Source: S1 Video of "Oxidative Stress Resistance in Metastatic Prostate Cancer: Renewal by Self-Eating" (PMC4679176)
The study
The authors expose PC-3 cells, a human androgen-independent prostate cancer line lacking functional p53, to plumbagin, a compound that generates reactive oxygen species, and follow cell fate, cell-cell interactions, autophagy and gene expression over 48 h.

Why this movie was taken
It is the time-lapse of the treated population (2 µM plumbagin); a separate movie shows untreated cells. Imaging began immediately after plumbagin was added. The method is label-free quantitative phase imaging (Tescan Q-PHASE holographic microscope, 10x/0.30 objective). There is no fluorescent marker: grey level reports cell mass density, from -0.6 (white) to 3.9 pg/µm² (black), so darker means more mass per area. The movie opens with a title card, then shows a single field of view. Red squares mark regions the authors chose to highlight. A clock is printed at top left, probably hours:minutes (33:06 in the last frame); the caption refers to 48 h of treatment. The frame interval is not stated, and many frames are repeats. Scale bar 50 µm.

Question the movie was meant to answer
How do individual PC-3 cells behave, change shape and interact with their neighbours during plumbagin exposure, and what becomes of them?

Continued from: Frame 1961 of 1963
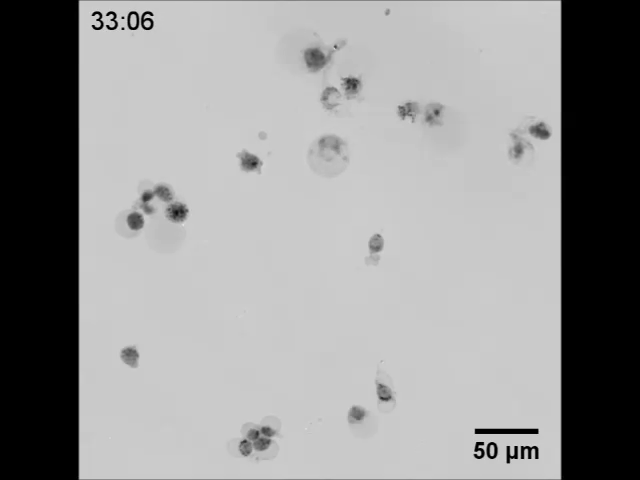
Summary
PC-3 cells stay spread and polarised through integrin adhesion, cytoskeletal tension and ion pumping. In plumbagin, which in other cells binds glutathione and shifts its redox balance (PMC6270689), these systems fail at different times in different cells. Within two hours many cells contract, leaving ragged tails. From about 04:42 swelling begins. In the four-cell cluster, dry mass first holds steady as the cells balloon, then drops as each empties between about 07:30 and 10:27. Dilution followed by mass loss fits failing ion control and then membrane permeabilisation. Some cells instead round into dense balls, and one loses over 40% of its mass within minutes without swelling first.

A bridge links the spindle and triangular cells by about 00:18 and is gone by 03:39. A strand reappears from about 15:45, and the triangular cell moves against its neighbour by 18:48, then repeatedly touches and draws back. It slips in within about 15 minutes after 21:06, and the joint cell keeps the summed mass of both. The joint cell balls up at 24:39–25:03, outlives the large dense ball (lysed 26:24–27:18), and is itself a pale ghost by 31:27. By 33:06 no clearly active, intact cell remains.

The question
The movie answers partly. Fate is clearest: these cells mostly contract or round, then lose mass, usually after ballooning, as in oncosis (frames 605–897, 1833, 1961). Timing varies widely, and the pair labelled apoptotic also ends swollen and pale (1245–1581).

Interaction is less certain. One pair makes a transient bridge, then contact, then merges (397–509, 1153–1445). Conserved mass and two traceable nucleolus-like spots suggest both cells' contents are inside one outline, but mass alone cannot tell entosis, fusion and overlap apart. No vacuole appears, although a "bird eye" vacuole with a dense inner cell is plain in the study's movie of another engulfed cell. In a further companion movie, two cells stack and later separate, so overlap can mimic engulfment. The ghost in 1961 has one envelope and no intact inner cell, so fusion or entosis with a lost inner cell fit best. "Polynuclear" is plausible but unproven.

In the untreated companion movie most cells stay spread, move and divide over about 20 hours, with only occasional pale remnants. That supports a treatment effect on the population, but single events cannot be attributed to plumbagin, and without markers the death pathway is not proven.

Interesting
1. Two cells round into dense balls and never divide: one from 03:39 until it blebs at about 17:24, the other from 07:45 to about 26:24. Untreated cells followed in the companion movie divide within about an hour and a half of rounding. This could be mitotic arrest, perhaps from thiol damage to tubulin, or simple detachment. The rounding is certain, the cause is not. Phospho-histone H3 with live DNA and tubulin markers would separate them.

2. Pale envelopes in the four-cell cluster persist from about 10:27 to 33:06. Known NINJ1-driven rupture breaks membranes in dying cells (PMC10307626), so this step may be weak here. I am confident of persistence, but NINJ1 is a guess. Another companion movie shows a treated cell losing an oncotic bleb and staying intact, so blebbing alone need not be fatal. Dye entry, LDH release and NINJ1 staining could test it.

3. The merged cell is the last to lyse, and it empties most: within two hours well under a fifth of its mass remains, whereas several other lysed cells keep about half in a dense core. Pooled antioxidants and ATP might delay failure, or two resistant cells may have met. The missing core could reflect nuclei that swelled or broke down before lysis. With one case, confidence is low. Differently labelled membranes, cytoplasms and nuclei would distinguish fusion from entosis. Glutathione sensors and survival in many merged and single cells, with ROCK inhibition or E-cadherin blockade, would test any benefit.

